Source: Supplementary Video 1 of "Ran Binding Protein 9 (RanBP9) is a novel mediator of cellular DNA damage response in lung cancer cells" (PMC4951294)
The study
The authors use human lung cancer cell lines to ask whether RanBP9, a scaffold protein found in both nucleus and cytoplasm, takes part in the response to DNA damage from ionizing radiation, and how it relates to the kinase ATM.

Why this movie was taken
To follow RanBP9 in living cells after irradiation, alongside blots of nuclear and cytoplasmic extracts. H460 cells were transfected with a RanBP9-GFP fusion and, 24 h later, given 10 Gy and imaged by live microscopy. Green is RanBP9-GFP. Three panels show the same field: merge (left), GFP alone (middle), transmitted light (right). Images were taken every 5 min; the printed clock (h:mm:ss) runs from 0:01:32 to 6:36:31. The delay between irradiation and clock zero is not stated. Scale bar 20 µm. Unirradiated and GFP-only controls are not in this file.

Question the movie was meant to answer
Does the distribution of RanBP9-GFP between nucleus and cytoplasm change in the hours after irradiation, and if so, how and when?

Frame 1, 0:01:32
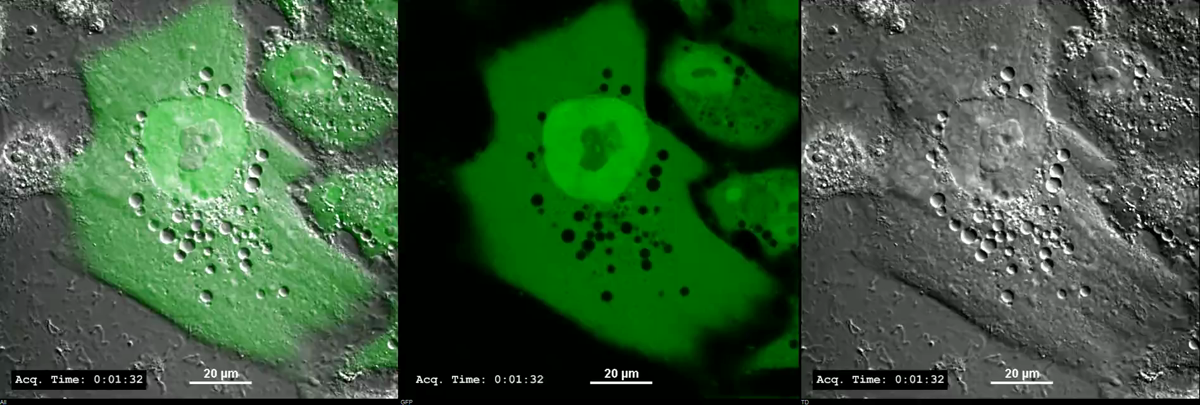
H460 lung cancer cells are holding RanBP9-GFP in both main compartments, with the nucleus already the richer one. In the large central cell, the nucleoplasm is clearly brighter than the smooth, diffuse cytoplasm. RanBP9 is a scaffold, known from other work as part of the CTLH ubiquitin ligase complex. Fused to GFP it is well over 100 kDa, too large to diffuse freely through nuclear pores, so its balance probably reflects regulated import, export and retention by binding partners.

The fusion is less abundant in the lobed nucleoli and forms no obvious foci in the nucleoplasm, such as repair proteins often make at breaks. Round bodies around the nucleus, refractile in transmitted light, exclude it; they are probably vacuoles or lipid droplets. The cell is spread and attached, with an intact nuclear outline. Smaller neighbours also express the fusion, with a brighter nuclear region and a more granular cytoplasm.

Ten gray makes hundreds of double-strand breaks per nucleus, and ATM typically activates within minutes. The movie asks whether that signalling shifts RanBP9 between compartments. Because the delay since irradiation is unknown, this nuclear enrichment could be the resting state, an effect of overexpression, or an early response already under way.

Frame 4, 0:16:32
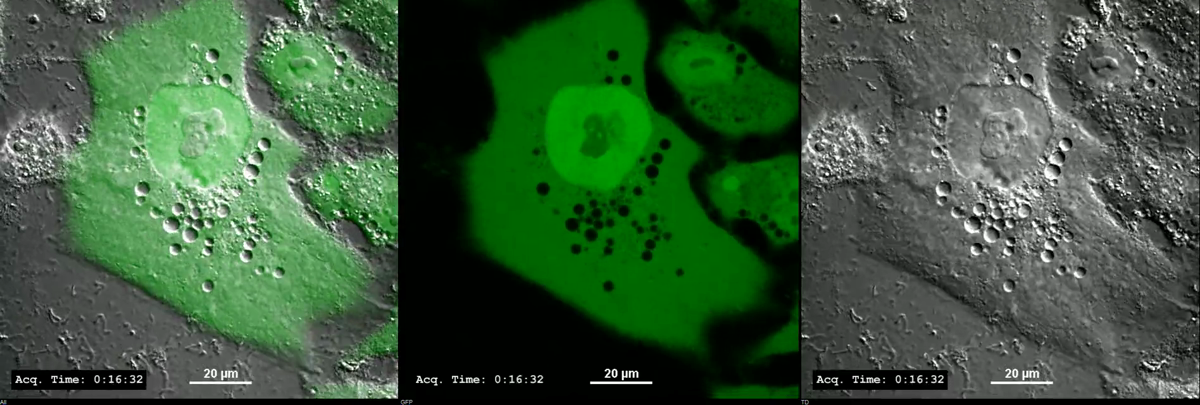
H460 cells keep RanBP9-GFP nuclear-biased, but that bias eases slightly over these 15 minutes rather than growing. In the large cell, the nucleus dims by about 6% while the cytoplasm hardly changes, taking the nuclear-to-cytoplasmic ratio from about 1.54 to 1.49. The upper neighbour's ratio falls too, from about 1.6 to 1.45. The nucleoli remain depleted and no repair-like foci appear. A compact bright body in another neighbour was already there at the start, so it cannot be read as a newly formed damage focus.

A slight excess of export over import could produce this, but so could settling of the preparation, because the whole field drifts a few micrometres. Since ATM activation typically takes minutes, a shift of RanBP9 into the nucleus might depend on slower downstream steps, may have happened before filming, or may not occur; the frames cannot separate these.

The cytoplasm is still active: the GFP-excluding bodies shift by a few micrometres relative to one another while staying clustered around the nucleus, probably through cytoskeletal transport and crowding. The cell remains spread, with an intact nuclear outline and no visible sign of death.

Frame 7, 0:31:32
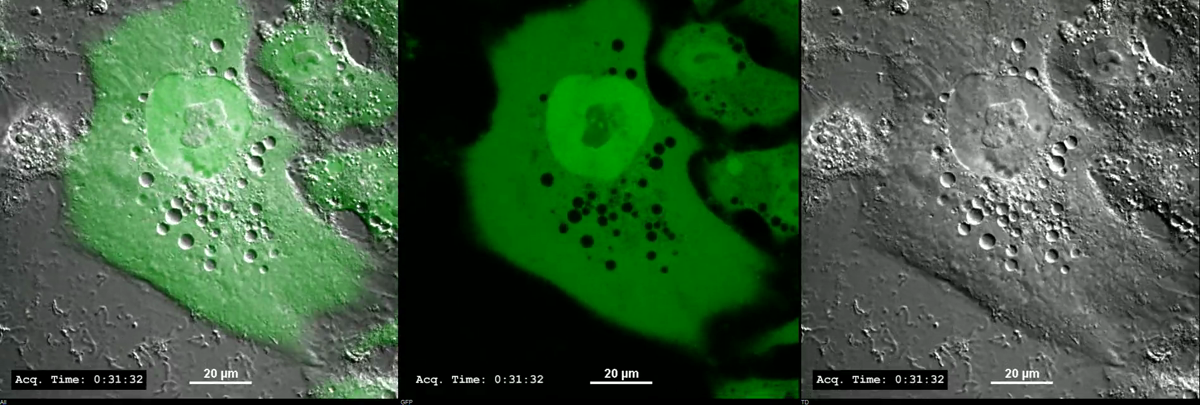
H460 cells stop losing nuclear RanBP9-GFP and settle at a steady balance by half an hour. In the large cell, the nuclear-to-cytoplasmic ratio slips a little further, to about 1.46, by 0:21 and then holds. The upper neighbour still eases slightly, to about 1.4. Import and export are probably close to matched in the large cell, or much of each pool is held by binding partners; a steady image cannot tell these apart.

The nucleoplasm remains smooth, without new foci. The tiny bright points inside the depleted nucleolus persist throughout, so they are more likely pockets of nucleoplasm within it than new sites of damage. RanBP9 therefore shows no visible gathering at breaks, though a small bound fraction could be hidden by the abundant diffuse protein.

GFP-excluding bodies keep rearranging beside the nucleus, and small ones regroup in the upper neighbour. The cells remain attached, so cytoplasmic movement continues without a nuclear gain of RanBP9.

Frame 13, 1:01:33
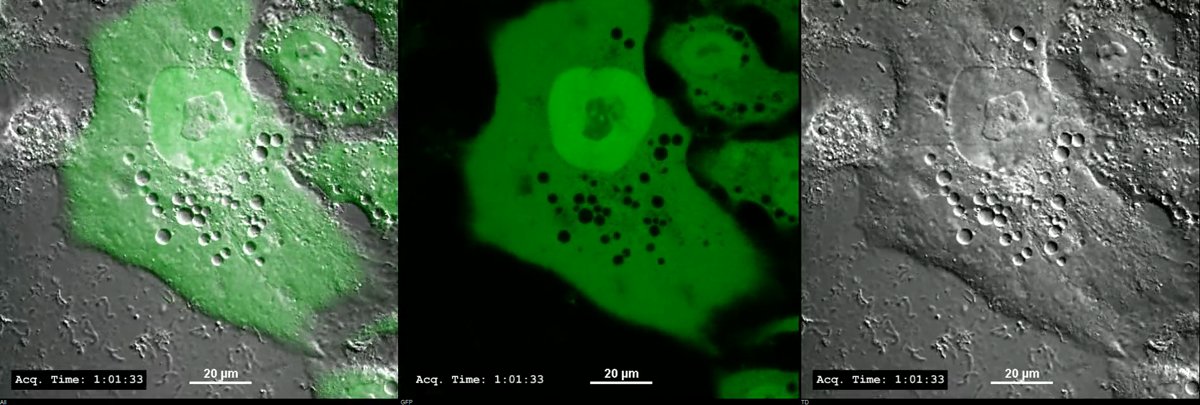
H460 cells may be starting to tip RanBP9-GFP toward the nucleus, but the step is barely measurable. In the large cell, the nuclear-to-cytoplasmic ratio stays near 1.46 until about 0:46, then the nucleus brightens by roughly 2% over a level cytoplasm. The bias is still below that at the start of filming, and the upper neighbour's ratio does not rise, so the change needs to continue before it counts as a response. If real, slow drift would fit slightly greater net import or better nuclear retention, perhaps after modification by a damage-activated kinase, though no kinase is visible here.

RanBP9 still spreads smoothly through the nucleoplasm, with nucleoli depleted and no foci, so there is no sign of recruitment to breaks. The neighbour's compact bright body fades by the end, through dispersal or by leaving focus.

GFP-excluding bodies keep shuffling beside the nucleus, and more are visible around the upper neighbour's nucleus. The large cell stays spread, so shrinkage or death is not driving the contrast.

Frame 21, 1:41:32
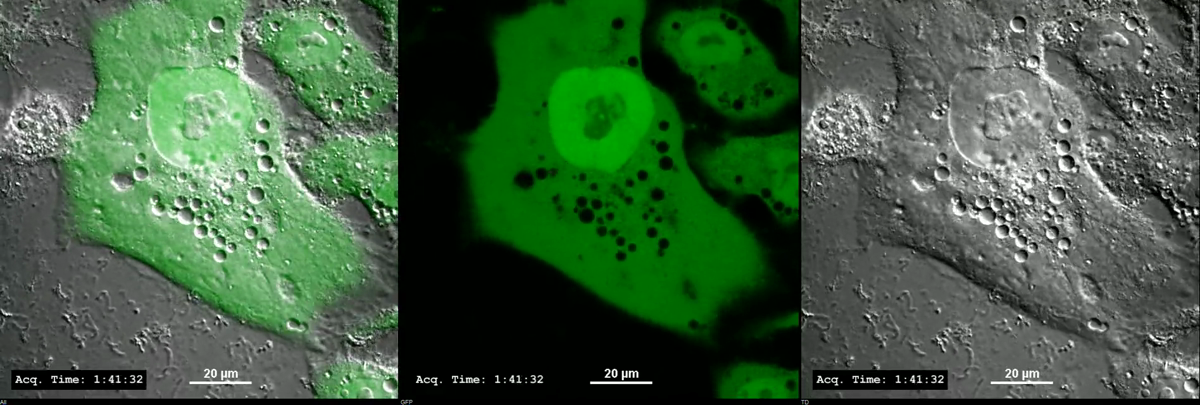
H460 cells keep RanBP9-GFP moving slowly toward the nucleus, at least in the large cell, which strengthens the tentative drift noted at one hour. Its nucleus brightens by about 4% over a level cytoplasm, bringing the nuclear-to-cytoplasmic ratio to about 1.53. That only regains the value at the start of filming. The upper neighbour's nucleus brightens too, but its cytoplasm does as well, leaving its ratio near 1.4, so it does not yet share the shift. The large cell's margin and nucleolus stay as sharp as before, which makes a focus change an unlikely cause.

This pace fits a small imbalance between import and export, or better nuclear retention, rather than rapid release of a cytoplasmic store. ATM signalling could cause it, but without an unirradiated control so could ordinary drift after transfection. The nucleoplasm remains smooth and free of foci, so added RanBP9 is not visibly concentrating at breaks.

A faint shadow at the outer side of the vacuole cluster becomes a distinct GFP-excluding body about 5 µm across, by growth or by rising into the focal plane. Another becomes distinct near the cell's lower tip at the end. The cell stays spread, with no sign of collapse.

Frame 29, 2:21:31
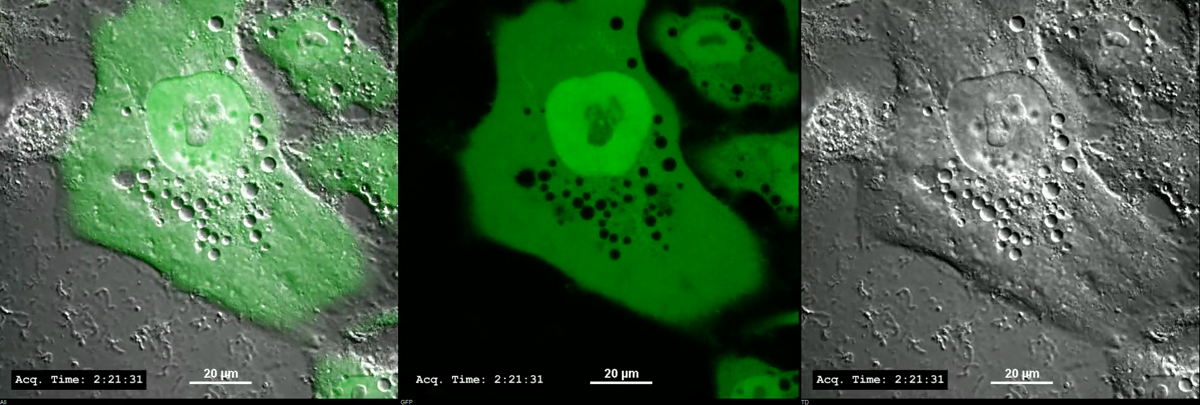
H460 cells extend the nuclear bias of RanBP9-GFP. In the large cell, the nucleus brightens by about 6% while the cytoplasm gains about half that, so the nuclear-to-cytoplasmic ratio reaches about 1.58 and passes its starting value for the first time. The upper neighbour now moves the same way, from about 1.38 to 1.44. There is no abrupt step, so import probably slightly exceeds export, or the nucleus retains the fusion better. Because the cytoplasm is not losing signal, continued synthesis of the transfected fusion may also be feeding the nuclear pool.

The nucleoplasm stays smooth and the nucleoli depleted, so RanBP9 still shows no visible gathering at breaks. The nucleus shifts slightly toward the vacuole cluster and rounds out at its pointed lower end, while its boundary remains intact.

The GFP-excluding body near the lower tip moves inward over about 20 minutes, then fades from view. That path fits inward transport of a macropinosome or late endosome, though its identity is unconfirmed. The cell is still spread and trafficking actively.

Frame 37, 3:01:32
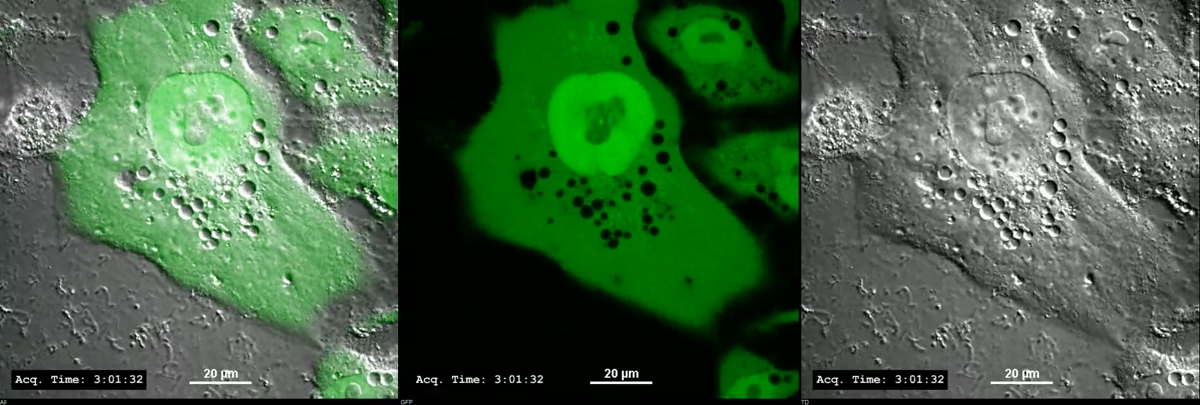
H460 cells keep deepening the nuclear bias of RanBP9-GFP at a steady pace. In the large cell, the nucleus brightens by about 6% over a nearly level cytoplasm, and the nuclear-to-cytoplasmic ratio rises to about 1.64. The upper neighbour climbs in parallel, from about 1.44 to 1.53, so the trend is shared by two cells. The course still fits a slow imbalance between import and export, or better nuclear retention, rather than a switch-like release.

The nucleoplasm remains smooth and the nucleoli depleted, so any added RanBP9 is not visibly gathering at breaks. The nuclear edge facing the vacuole cluster becomes shallowly notched. A small GFP-excluding body rests against that edge at 2:46 to 2:51, just as the notch forms, so local pressure may start it; cytoskeletal pull is as possible. No leakage is visible.

Another small body leaves the cluster and moves roughly 10 µm outward into the lower cytoplasm. With the earlier inward mover, this suggests two-way transport. The cell stays spread, with no sign of death or division.

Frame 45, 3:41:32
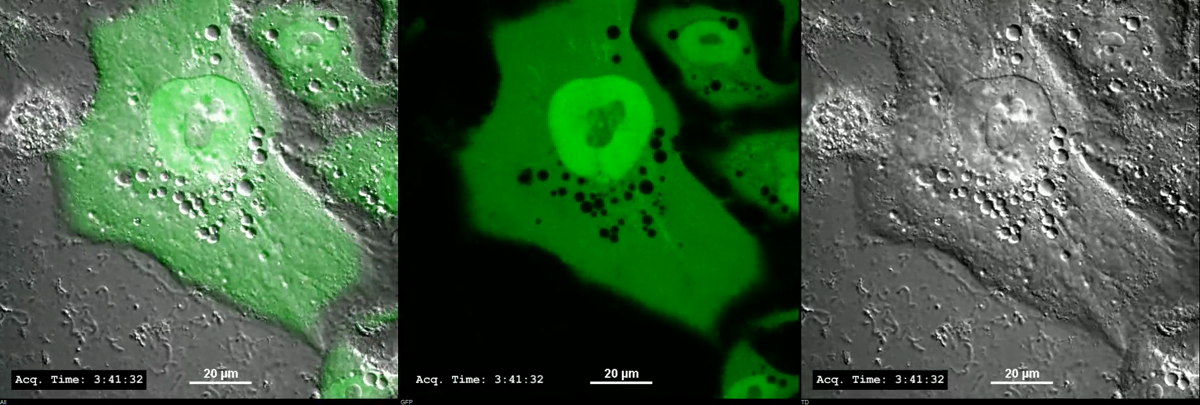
H460 cells carry the nuclear bias of RanBP9-GFP further, and the large cell now shows its clearest contrast so far. Its nucleus brightens by about 6% while the cytoplasm stays level, taking the nuclear-to-cytoplasmic ratio to about 1.72. Bleaching would dim both compartments, so it cannot explain this; net import or better nuclear retention can. The cytoplasm shows no matching loss, so newly made fusion may be replacing what enters. The cell margin and nucleolar contrast are little changed, so focus is unlikely to drive the gain. The upper neighbour's nucleus also brightens over a level cytoplasm, giving support beyond one cell. A role for ATM remains a guess.

The nucleoplasm is still smooth and the nucleoli depleted, with no repair-like foci. The shallow notch facing the vacuole cluster sharpens into a cleft, making the nucleus slightly heart-shaped; pressure or cytoskeletal pull probably folds the envelope, with no visible leakage.

The small body in the lower cytoplasm disappears from view early on. Faint streaks of RanBP9-GFP appear below the cluster, possibly along cytoskeletal bundles or membrane folds. The cell stays spread and undivided.

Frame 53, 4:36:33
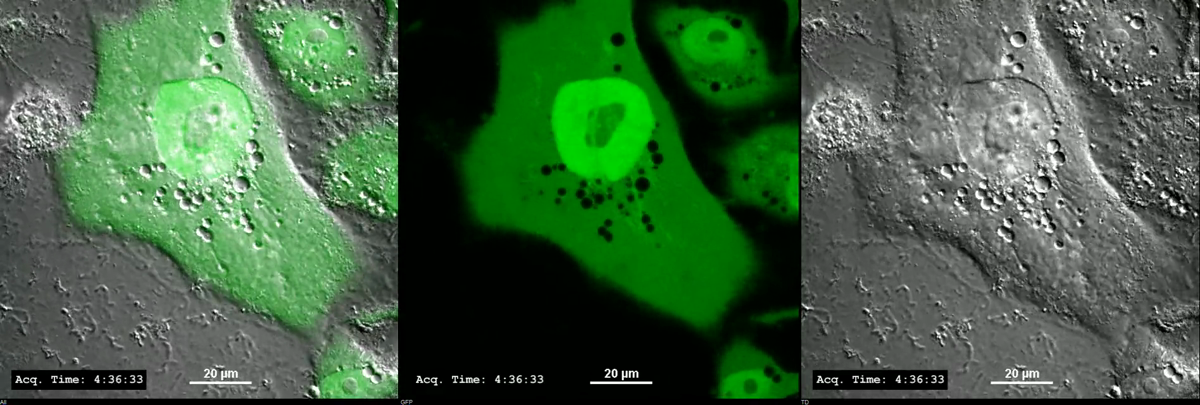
H460 cells add to the nuclear bias of RanBP9-GFP a little faster. In the large cell, the nucleus brightens by about 10% in 55 minutes while the cytoplasm gains only about 2%, and the nuclear-to-cytoplasmic ratio reaches about 1.85. The last half hour, when images are about ten minutes apart, contributes much of this. The upper neighbour's nucleus brightens by about 9%, so the trend extends beyond one cell. This again fits net import or better nuclear retention, with continued synthesis possibly supplying the fusion. The cell margin softens slightly, so a small focus change could contribute.

The nucleoplasm still shows no foci. RanBP9 remains low in the nucleolus, whose brighter internal pockets become more distinct, probably because it rotates or reshapes.

The nuclear cleft weakens after about 4:06 but can still be traced as a faint groove at the end, and it does not look like early nuclear fragmentation. GFP-excluding bodies draw inward, lying on average about 24 µm from the nuclear centre instead of 27, and the large one at the cluster's outer side disappears from view by 4:26. The cell remains spread.

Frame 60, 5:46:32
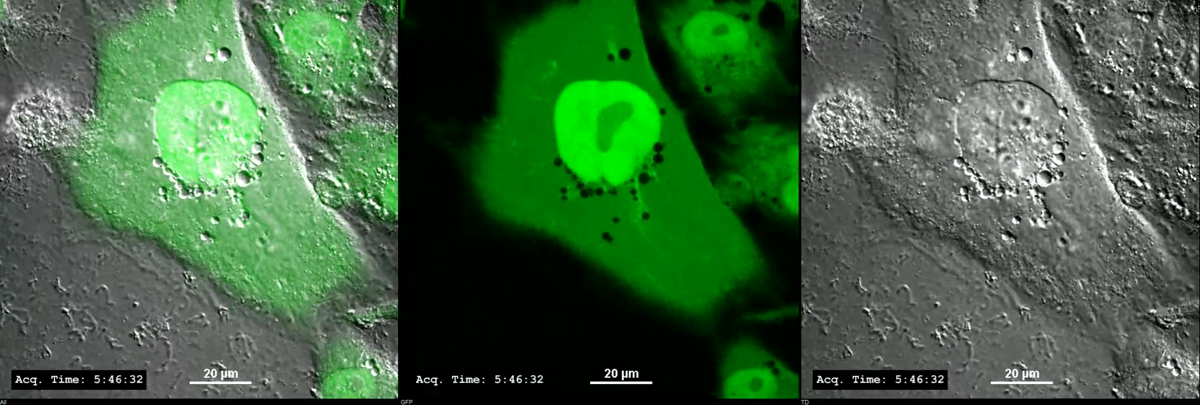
H460 cells push RanBP9-GFP's nuclear bias further, and the large cell reaches its strongest contrast yet. Its nucleus brightens by about 13% in 70 minutes while the cytoplasm gains about 3%, taking the nuclear-to-cytoplasmic ratio to about 2.0. The upper neighbour's nucleus brightens by about 11% over a nearly level cytoplasm, so the trend is shared, although its cause remains untested. With no cytoplasmic loss, simple transfer from a fixed pool does not fully explain the gain. The cell margin also softens, the nucleus broadens late, and the nucleolus loses some contrast, so a focus shift may contribute.

RanBP9 still forms no nucleoplasmic foci. The nucleolus remains darker than the nucleoplasm and its brighter inner pockets mostly disappear as it becomes comma-shaped.

The nuclear cleft deepens again at the edge, with a small GFP-excluding body at its mouth from about 4:56, which fits local indentation of the envelope. Other bodies gather tightly against that edge, and one from above reaches the nucleus within 20 minutes, then slides along its side, probably along microtubules. Beside the bodies, a bright strand of RanBP9-GFP sharpens from the nuclear edge outward, perhaps on cytoskeleton or membrane. The large cell remains spread and undivided.

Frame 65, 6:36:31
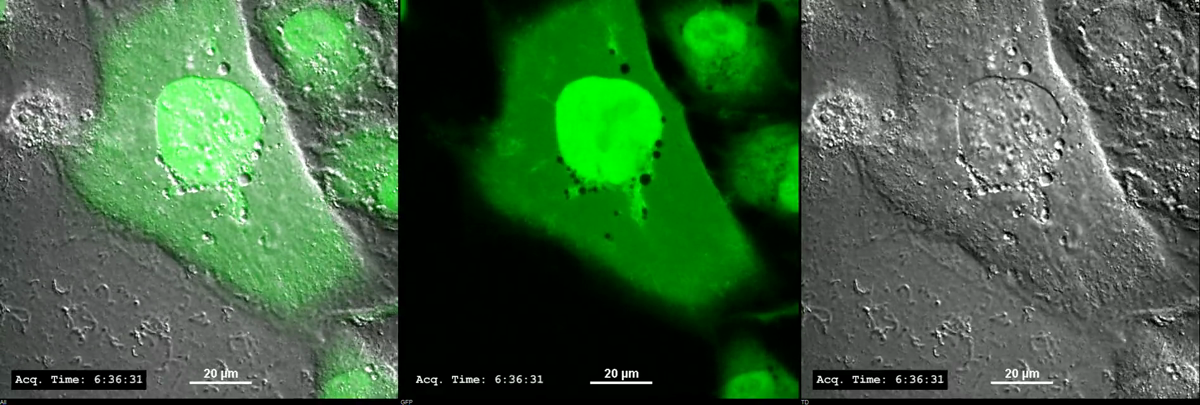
H460 cells end the movie with RanBP9-GFP strongly biased to the nucleus. In the large cell, the nuclear-to-cytoplasmic ratio rises only slightly, to about 2.1, with the cytoplasm slightly brighter; its nucleus is near the display's ceiling, so further gain may be hidden. The upper neighbour's nucleus, well below that ceiling, still brightens by about 10%. Over the whole movie, the gain is gradual and without visible foci, consistent with slow net import or retention. Without controls, it cannot be assigned to radiation or ATM.

The nucleolus fades steadily into the nucleoplasm, but neighbouring nucleoli fade too, cell margins blur and the nuclear cleft shrinks. The focal plane has therefore probably moved a little, rather than RanBP9 entering nucleoli, which makes late intensity gains less certain.

The strand beside the vacuole cluster widens into a patch far brighter than the surrounding cytoplasm. RanBP9 may gather there on membranes, aggregates or the cytoskeleton; in HeLa cells the endogenous protein partly colocalizes with microtubules (PMC4319831). Focus may contribute. A large GFP-excluding body above the nucleus drifts about 4 µm toward it. The cell stays spread and undivided.

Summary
H460 cells keep RanBP9-GFP in both nucleus and cytoplasm. Its balance probably reflects import, export and retention by partners, because the fusion is too large to diffuse freely through nuclear pores. In the large cell, the nuclear-to-cytoplasmic ratio starts near 1.54, eases to about 1.46 by 0:21 and holds there until about 0:46. It then climbs slowly, regaining its starting value by about 1:41 and reaching 1.58 at 2:21, 1.72 at 3:41, 1.85 at 4:36, 2.0 at 5:46 and 2.1 at 6:36. The nucleus brightens throughout the climb, while the cytoplasm stays level or brightens slightly. The upper neighbour follows a similar dip and later rise, and other neighbouring nuclei also brighten late. RanBP9 forms no visible repair-like foci in the nucleoplasm, so its gain looks like a change in the whole pool rather than gathering at breaks. Meanwhile, GFP-excluding bodies, probably vacuoles or lipid droplets, move continually and end up fewer in view and packed against the nucleus, whose envelope is cleft beside them for much of the second half. The large cell stays spread and undivided throughout.

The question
Partly answered. RanBP9-GFP shifts toward the nucleus gradually over hours: a slight fall in bias during the first 20 to 30 minutes, a tentative rise by 1:01, a clear rise above the starting level by 2:21, and the strongest bias at 5:46 to 6:36. The nucleus brightens while the cytoplasm does not dim, which excludes bleaching as the cause and fits net import or better retention. Because the cytoplasm loses nothing, simple transfer from a fixed pool is not enough; continued synthesis of the transfected fusion, or a change in the optical section, probably adds to both compartments. The trend up to about 3:41 is the most secure, since cell margins and nucleolar contrast stay steady; later values are blurred by focus and near-saturation. Other work reports RanBP9 accumulating in the nucleus within hours of genotoxic stress (PMC8589326). An earlier response may have been missed, and unirradiated and GFP-only controls are absent here, so this movie alone cannot show that radiation or ATM causes the shift.

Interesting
The GFP-excluding bodies below the nucleus draw in, from about 32 µm to 22 µm from its centre on average, and fewer stay in view. The envelope notches from about 2:51 and is cleft by 3:41; small bodies lie against the notch as it forms and in the cleft's mouth from about 4:56. Inward transport, probably by dynein, may press on or fold the envelope. I am fairly sure of the gathering, less of the cause. Lysosome and lipid dyes, nocodazole, dynein inhibition and lamin imaging in z-stacks would test it.

RanBP9-GFP streaks beside the vacuole cluster appear by 3:41, sharpen into a strand by about 5:00 and widen into a bright patch by 6:36, with a fainter streak near the bodies above the nucleus. It could be gathering on membranes or microtubules, which endogenous RanBP9 partly follows in HeLa cells (PMC4319831), or aggregating from overexpression. Confidence is moderate that the gathering is real, low for its cause; organelle and tubulin markers, photobleaching recovery and staining of endogenous RanBP9 would help.

Nucleolar exclusion of RanBP9 fades from about 5:00, later in neighbours as well. A small focus shift is likeliest, though debris on the substrate stays sharp in transmitted light, and nucleolar reorganization after damage is possible. Confidence in a biological change is low; z-stacks with a nucleolar marker, with and without irradiation, would decide.

